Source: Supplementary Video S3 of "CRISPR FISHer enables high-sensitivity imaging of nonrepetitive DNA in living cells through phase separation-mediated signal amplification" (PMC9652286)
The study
The authors develop a CRISPR label for specific DNA sequences in living human cells. Nuclease-dead Cas9 and one sgRNA carrying PP7 RNA aptamers bind the target; a GFP fusion with a trimerising domain (foldon-GFP-PCP) binds the aptamers. They apply it to chromosomal genes, chromosome breaks, extrachromosomal circular DNA (eccDNA) and viral DNA.

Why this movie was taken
It belongs to the part on how individual labelled DNA loci move. The target is eccBEND3, a native eccDNA of HepG2 human liver cancer cells; the sgRNA matches its junction sequence, which is absent from the linear genome. Left: 3D view (white box with grid) of the green foldon-GFP-PCP signal. Right: 3D plot of tracks on X, Y and Z axes in µm, with a colour bar labelled Time and another labelled Area (0.133 to 11.113). Tracking covers about 5 min; frame interval not stated, no clock. The 5 µm scale bar is in the right panel.

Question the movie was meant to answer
How do individual eccBEND3 loci move in a live cell over a few minutes, for comparison with a chromosomal locus?

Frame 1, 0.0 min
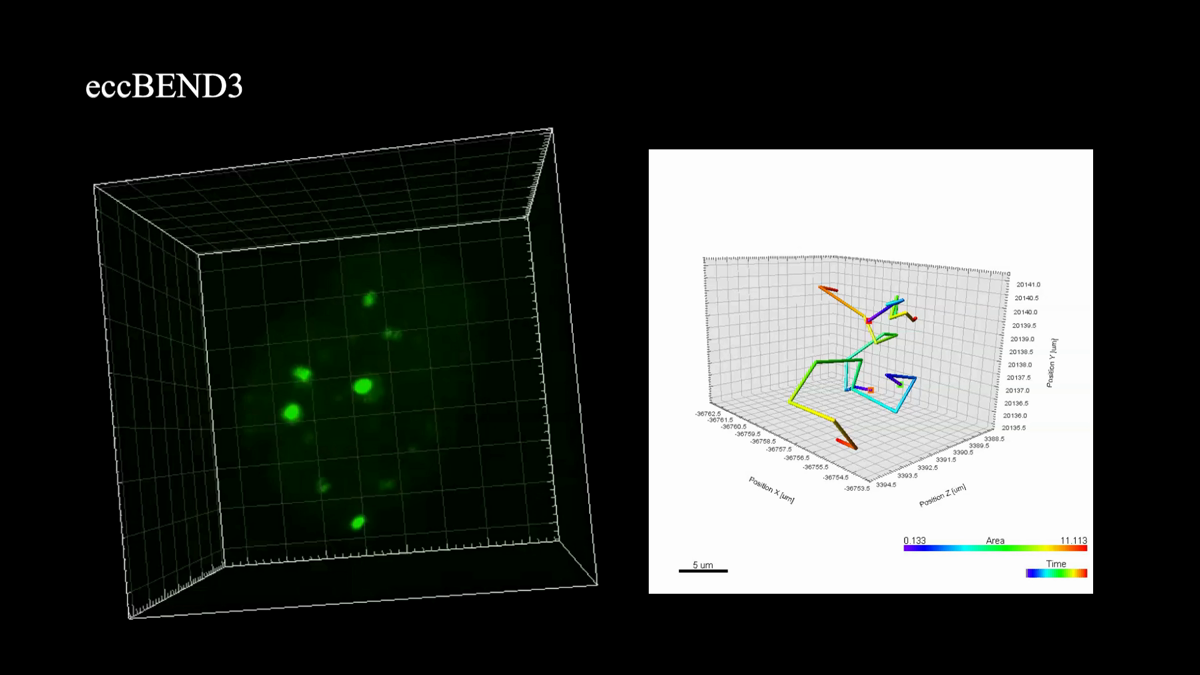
The subject is a living HepG2 nucleus carrying eccBEND3, circular DNA that exists apart from the chromosomes. Its junction, where the two ends of the excised BEND3 segment joined, gives dCas9 and its sgRNA a site the linear genome lacks. The PP7 hairpins on the sgRNA bind foldon-GFP-PCP; because foldon trimerises, each bound complex can recruit further GFP and sgRNA, building a bright assembly on a single-copy sequence. Circles have no centromere and are not part of a chromosome fibre, so they may roam farther than a gene locus, though chromatin crowding, transient tethering and the bulky label could restrain them. The tracking tests this.

At the start, about eight foci of unequal brightness are scattered through a faint haze, probably unbound GFP filling the nucleoplasm. The cell therefore appears to hold several separate circles or clusters. Brightness need not count copies: the strongest foci could be clustered circles or larger label assemblies, and some weak ones could be partly assembled or off-target. One still image cannot show motion, but the plot already displays time-coded paths; some wander over several micrometres while others stay compact, suggesting that mobility differs between loci. Whole-nucleus drift could contribute, so movement of foci relative to one another matters most.

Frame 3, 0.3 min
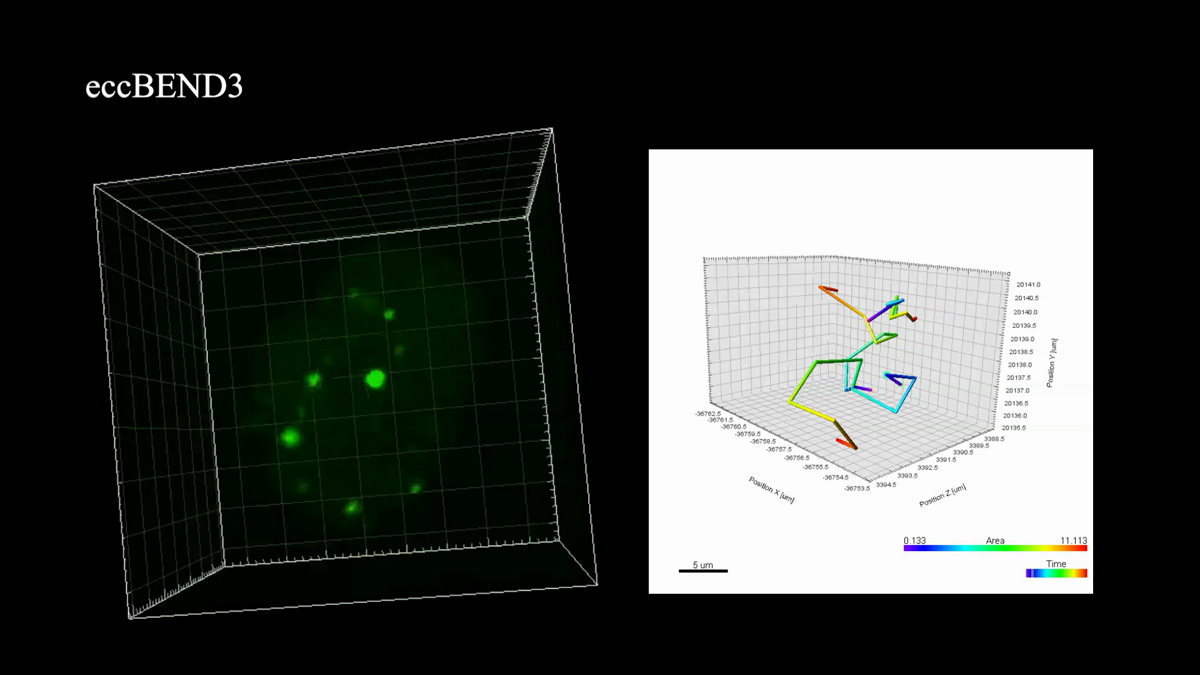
The eccBEND3 foci are moving independently, so drift or rotation of the whole nucleus cannot explain most of what happens here; the hazy nuclear outline scarcely shifts. If the bright foci are matched to their nearest counterparts, the two neighbouring ones part: one shifts more than its own width toward the lower end of the nucleus, while its partner moves slightly inward. Meanwhile the lowest bright focus moves up toward the interior, and the brightest shifts by most of its own width, about as far as the lowest one, so it is not yet set apart by low mobility. Unequal steps in different directions would fit circles diffusing through chromatin of varying density, some perhaps transiently tethered, though two positions cannot separate diffusion from directed transport.

Fainter foci appear in new places near both ends of the nucleus; they may be the earlier faint ones after long steps, or different circles, so their identities are uncertain. Several foci dim while the brightest and the nuclear haze do not, which argues against uniform bleaching. Because this view renders a stack, a circle moving in depth should fade only if it leaves the imaged depth or falls between planes; motion during acquisition or a change in bound label could also dim it. Loss of the circles themselves is unlikely.

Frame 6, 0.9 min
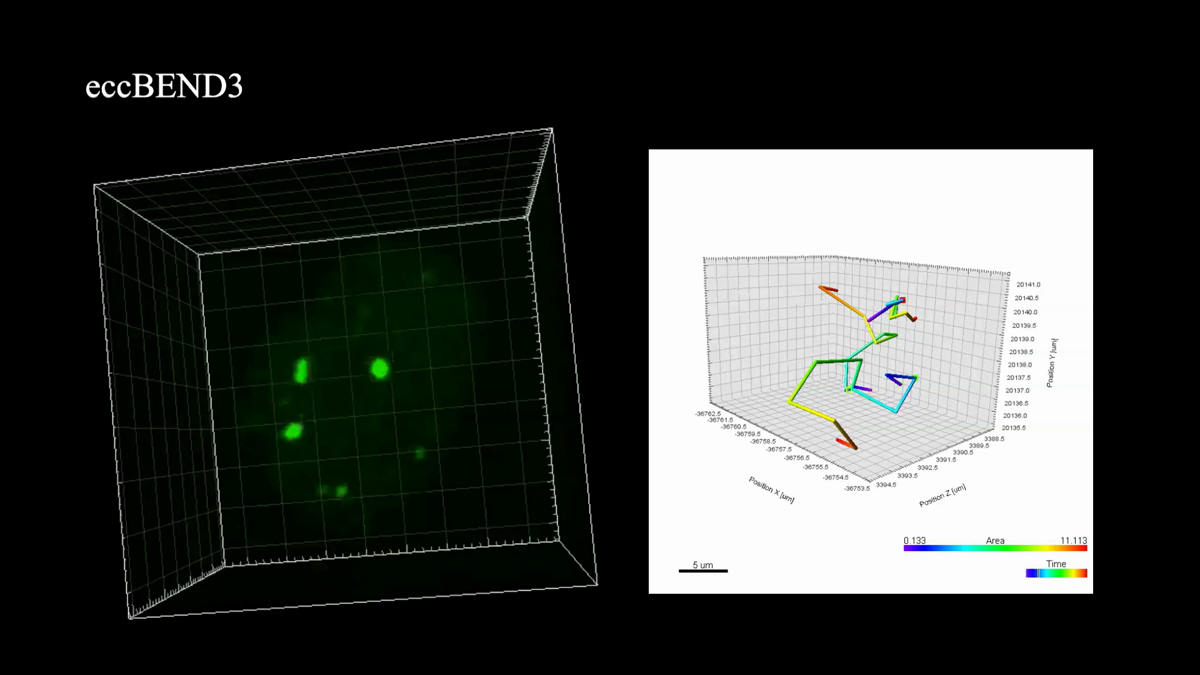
The eccBEND3 foci keep moving by unequal steps. All five that can be matched with reasonable confidence shift toward the upper end of the nucleus, but the hazy nuclear outline stays nearly still, so whole-nucleus drift can account for only a small part. The shared direction may be chance among a few foci, or local chromatin flow. The lower-right focus travels several times farther than the left-hand one, while the brightest focus and its upper-left neighbour move apart. That fits circles exploring chromatin with different local constraints, though a single step does not show active transport.

The upper-left focus brightens and becomes elongated. Two circles may lie too close to resolve, or one may have moved during acquisition; a stretched label assembly is also possible. Its recovery supports the earlier reading that dimming did not mean DNA loss. The three foci in the upper nucleus have vanished or faded, with only a faint spot farther out. They may have left the sampled depth or moved too fast to register, and label dissociation remains possible.

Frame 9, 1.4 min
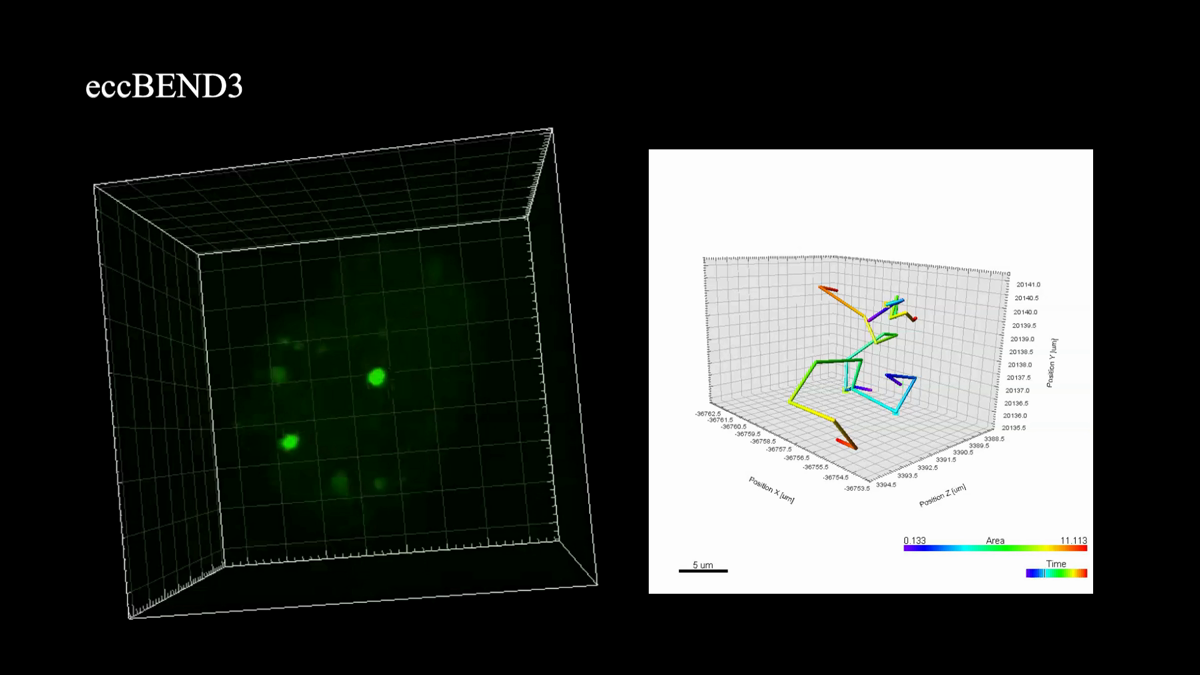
The eccBEND3 foci now split into a restrained set and a more changeable set. The brightest focus and the left-hand one each shift only a little toward the lower end of the nucleus, reversing their previous step, while the lowest focus, if correctly matched, shifts slightly the other way. The hazy nuclear outline does not follow them, so the reversals suit locally confined circles stepping back better than a wobble of the whole nucleus.

The elongated upper-left focus is gone. A dim, broad focus lies nearer the nuclear edge, with three faint points above it. Two unresolved circles may have separated, but the faint points could equally be other circles coming into view. The lower focus also becomes more diffuse. Broadening with dimming could mean motion during acquisition, movement to the limit of the sampled depth, or loosening of the foldon-GFP-PCP assembly. The nuclear haze has faded by only about 5% since the start, so general bleaching is too small to explain the loss of these foci.

The lower-right focus is missing from its old place. A small focus nearer the bottom pair may be the same circle after a long step, but that identity is uncertain.

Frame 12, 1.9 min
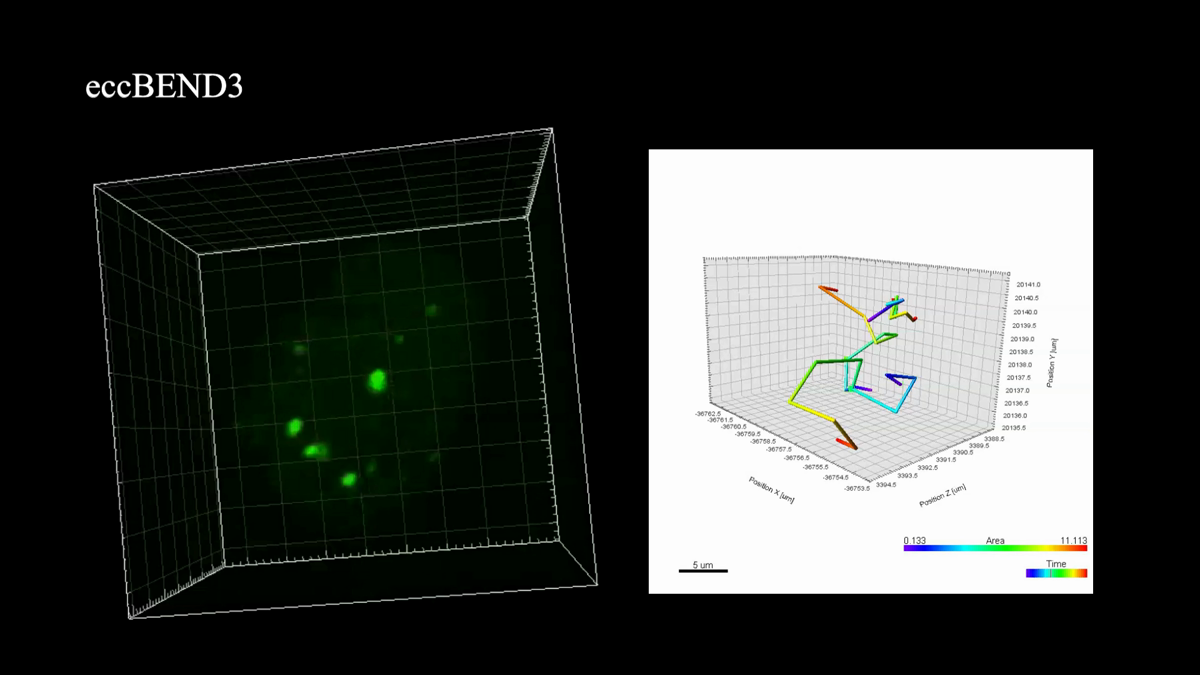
The eccBEND3 foci change brightness as well as position. The lowest left focus, broad and dim before, is now compact and bright after only a small sideways shift. Such quick recovery could be a return to a sampled plane, a pause after moving during acquisition, or fresh recruitment of foldon-GFP-PCP; the frames do not separate these.

Two bright foci now lie where a single left-hand one stood, one slightly above and one inward. Copying of a circle within half a minute is implausible. Either a cluster has separated, or a second circle has arrived. The dim focus near the upper-left nuclear edge could be the newcomer after a long step, although a similarly faint focus still lies somewhat above its old place and may equally be its continuation. The inward focus has a bright end and a dimmer flank, suggesting two unresolved circles or motion during acquisition.

The brightest focus barely moves while its surroundings rearrange, so it may be held transiently, trapped in dense chromatin or slowed by a large assembly. Faint foci reappear in the upper nucleus and at lower right, but their identities remain uncertain.

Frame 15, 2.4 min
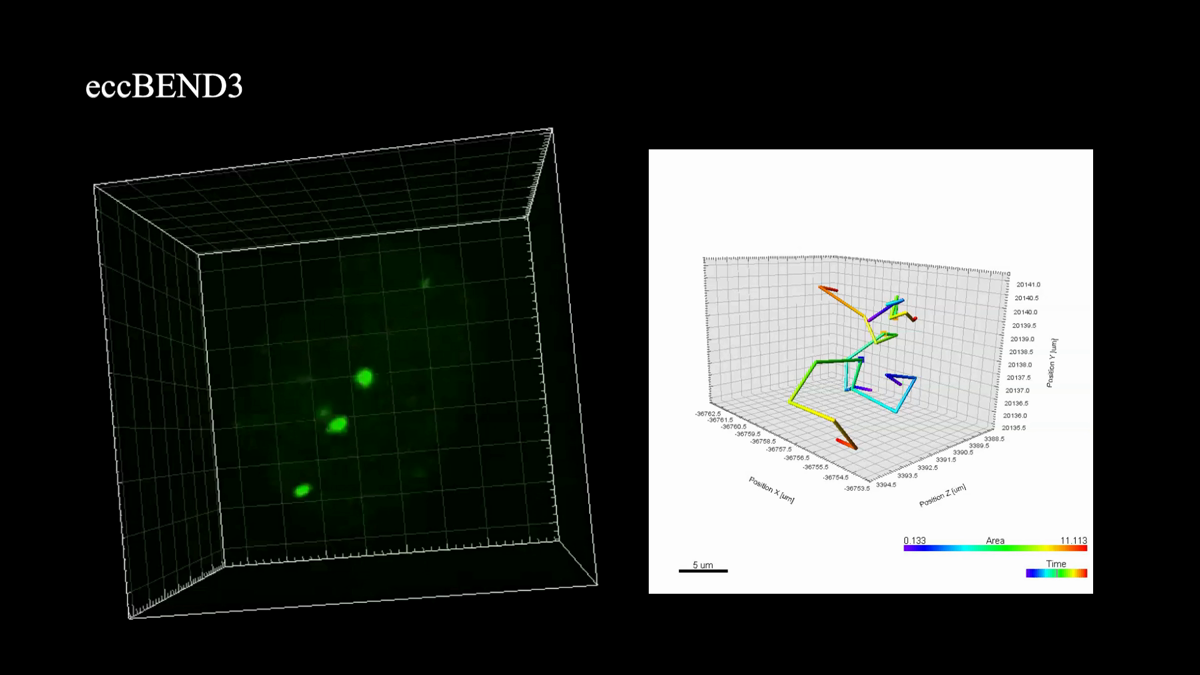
The eccBEND3 circles have rearranged more in this half-minute than before, and the changed spacing between them again rules out a simple rigid turn of the nucleus. Four bright foci are now three. One, elongated and with a dim companion, lies well inward of the former left-hand pair and much closer to the brightest focus. The pair may have come too close to resolve, or one circle moved inward while the other faded from view. The third bright focus sits near the lower left edge: either the lowest circle made a long sideways step, or a member of the left pair descended and the lowest one vanished.

Such steps suit circles that chromatin holds only loosely, though at this sampling they could equally be the sum of many small diffusive moves.

The brightest focus shifts by most of its width, so its near-stillness a half-minute ago was not a fixed hold; it is probably slowed or loosely confined. Most faint foci dim or disappear, although one small spot sharpens in the upper nucleus. The nuclear haze weakens by about 6% in the same interval, too little on its own to remove them, so movement out of the sampled depth or label loss remains possible.

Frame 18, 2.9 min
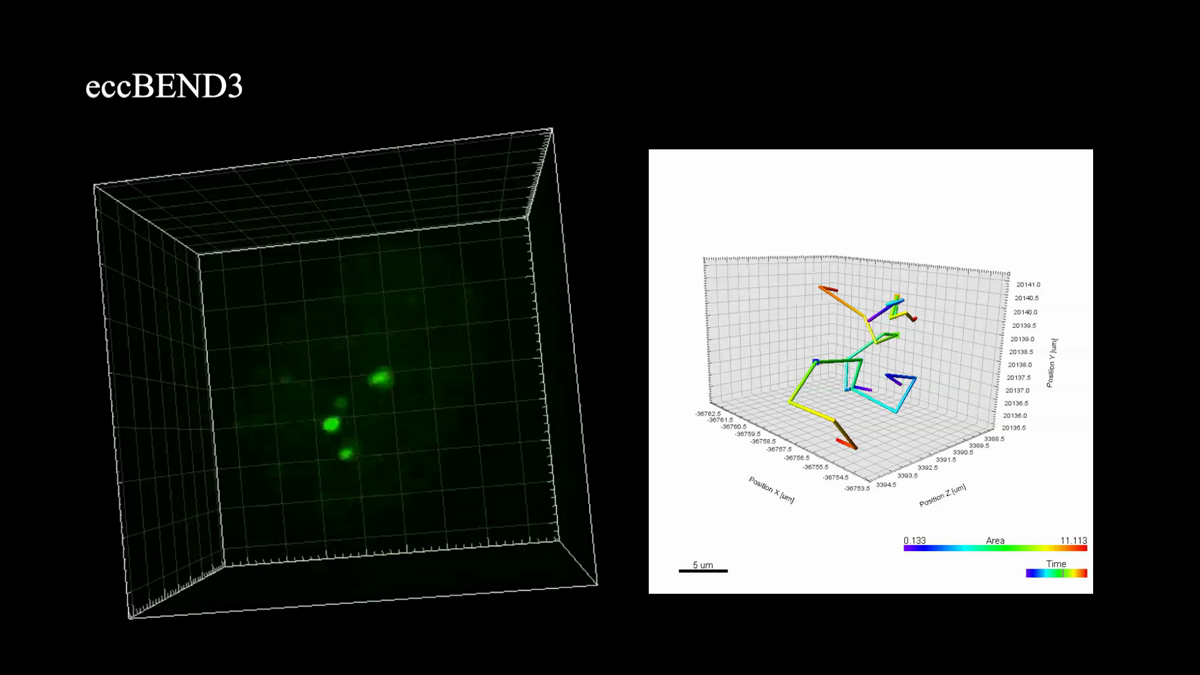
The eccBEND3 circles continue to rearrange, while the long-dominant focus steps back. It shifts by about its own width toward the right side of the nucleus, undoing its last step and returning close to where it lay a minute ago, which supports loose local confinement. It becomes broad and less intense at its peak, yet its summed signal falls little more than the nuclear haze does. The label is therefore mainly spread out, as motion during acquisition or two overlapping circles would produce, with little sign of label loss.

The central focus, elongated before, is now compact and shifts slightly left, while its dim companion appears to move the other way. If correctly matched, these two were close neighbours without a firm link.

The lower-left focus has gone, and a smaller one lies just below the central focus. It may be the same circle after a long inward step, or one released from the elongated focus while the other faded from view. The plot's marker advances along a long segment, supporting a large step by a tracked circle without showing which one. Weakly held circles could travel this far by diffusion alone.

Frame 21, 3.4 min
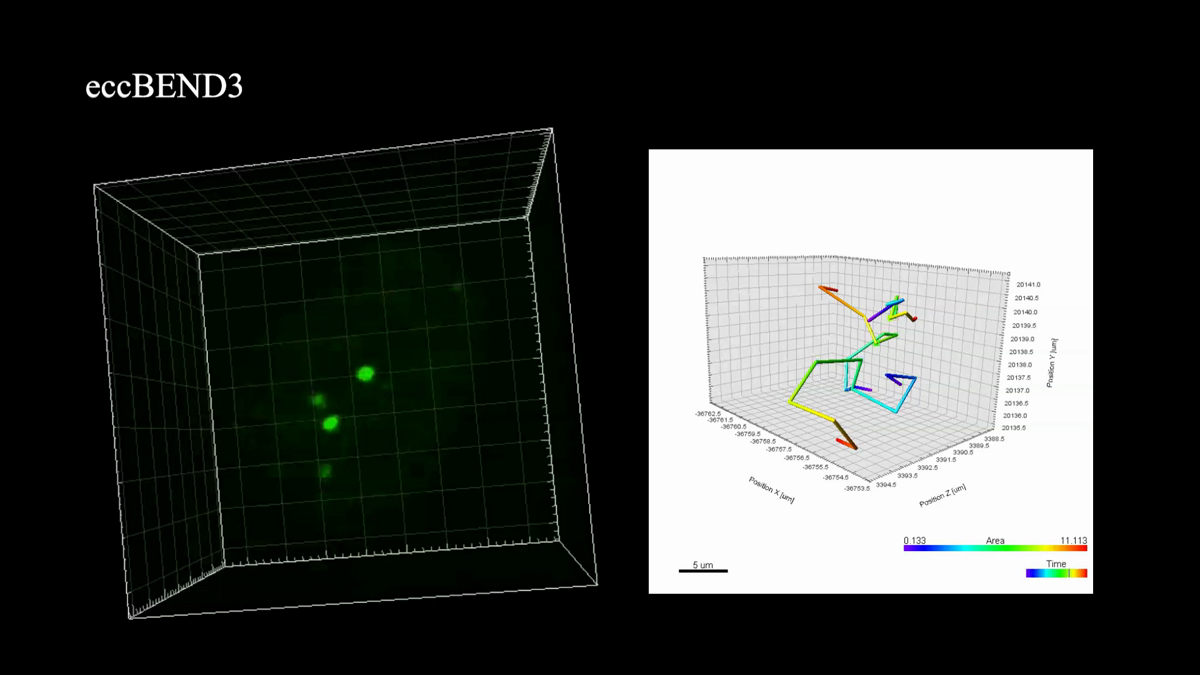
The eccBEND3 circles now show local wobbling beside longer steps. The long-dominant focus moves back by about its own width, roughly undoing its last step, and is compact again with about the same total signal. That points to motion or overlap during acquisition at 2.9 min more than to label loss, and the repeated back-and-forth suggests jostling within a local chromatin pocket.

The central focus stays almost still sideways while its three neighbours all move leftward by different amounts, so simple nuclear drift does not explain their motion. If it is the circle that came inward earlier, its sideways mobility has changed with time, as expected if circles alternate between loose and trapped states. Stillness in this view need not mean rest in three dimensions, however: the plotted path onward from the lower marker of 2.9 min is another long segment. Either that track follows a different circle, or the central one is moving in depth.

Its companion brightens as it moves left, reversing its earlier direction. The lowest focus steps farther down and becomes dim and diffuse, through label loss, motion during acquisition or departure from the sampled depth. The nuclear haze falls by about an eighth, so gradual bleaching may now add to such dimming. A faint spot near the upper right of the nucleus cannot be matched to an earlier circle.

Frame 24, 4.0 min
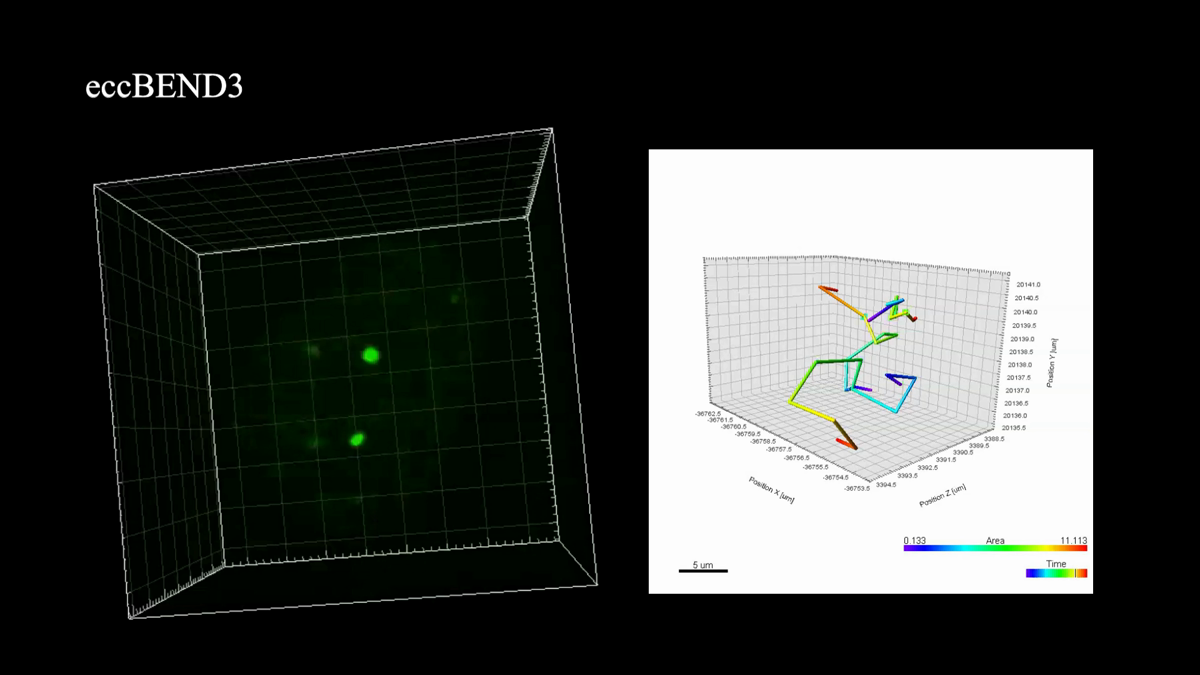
The two brightest eccBEND3 foci now move apart. The long-dominant focus steps by more than its own width toward the upper end of the nucleus, while the central focus, almost still sideways in the last interval, shifts about twice its width down and to the right. Their separation grows by nearly half, so in-plane drift or rotation cannot explain it. The central focus's change to a long sideways step could fit intermittent trapping, with chromatin or a transient contact holding the circle and then releasing it, though free diffusion and earlier movement in depth would also give uneven steps in this view. The dominant focus does not return this time and moves beyond its earlier range, so it is probably slowed rather than strictly caged.

The companion and the lowest focus are gone from their old places. Two dim foci lie to the left, one well above the companion's old position and one between the two old positions. They may be the same circles with less signal, but their identities are uncertain. The nuclear haze has lost more than a third of its starting level, so bleaching probably weakens labels gradually; it fell too little in this half-minute to make two foci vanish by itself. Motion, departure from the sampled depth or label loss must contribute.

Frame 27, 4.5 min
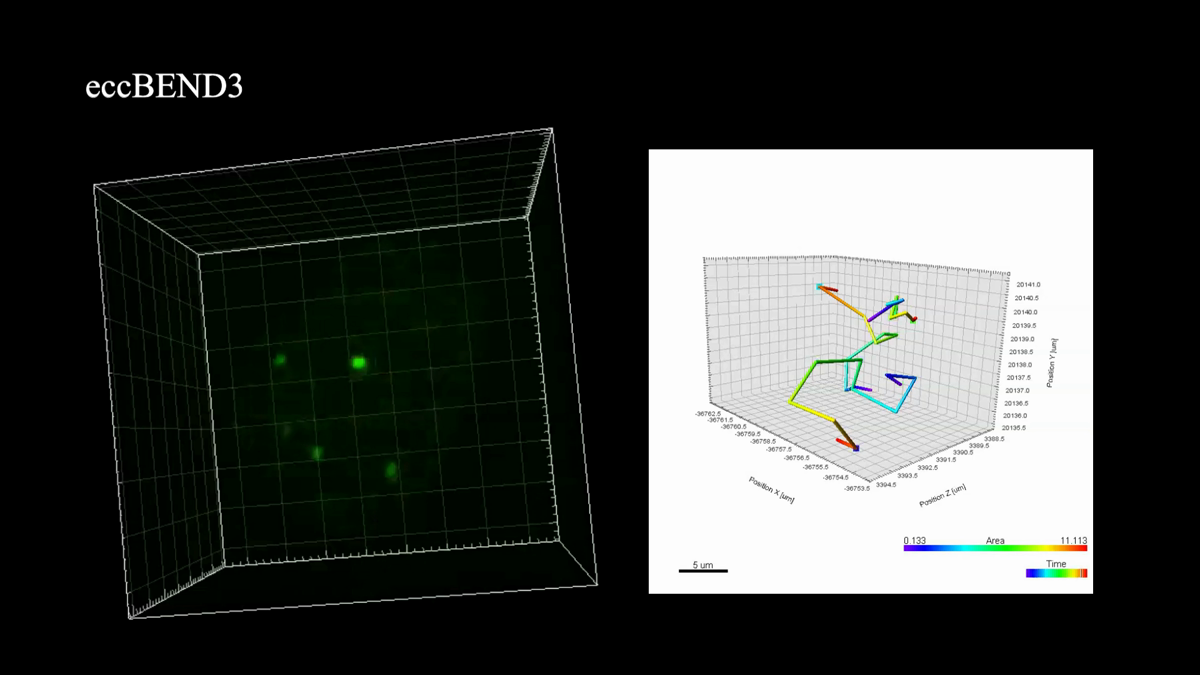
The eccBEND3 circles keep changing position and brightness independently. The long-dominant focus steps by nearly its own width down and left, partly undoing its last upward move, which again suits slow wandering or loose confinement. All four likely matches shift at least slightly downward, but the nuclear haze moves far less than most of them, so drift contributes little, and their unequal sideways steps need another cause.

The other bright, central focus has left its place. It may have become the dimmer, elongated focus lower right, a second long step in about the same direction; the late course of the plot's lower track fits this. A match to the lower-left focus requires a step almost as long, so the identity is uncertain and this is not evidence of active transport.

The two dim left-hand foci, if correctly matched, become about twice as bright, one moving outward and the other barely moving sideways. A still fainter focus lies above the lower one and could be its true continuation. Brightening here, while the haze falls by about a seventh and the dominant focus by nearly a quarter, shows that gradual bleaching is not the only influence. Change in sampled depth, motion during acquisition and label exchange remain possible. The plot's two markers lie at outer ends of late track segments, consistent with long-range wandering.

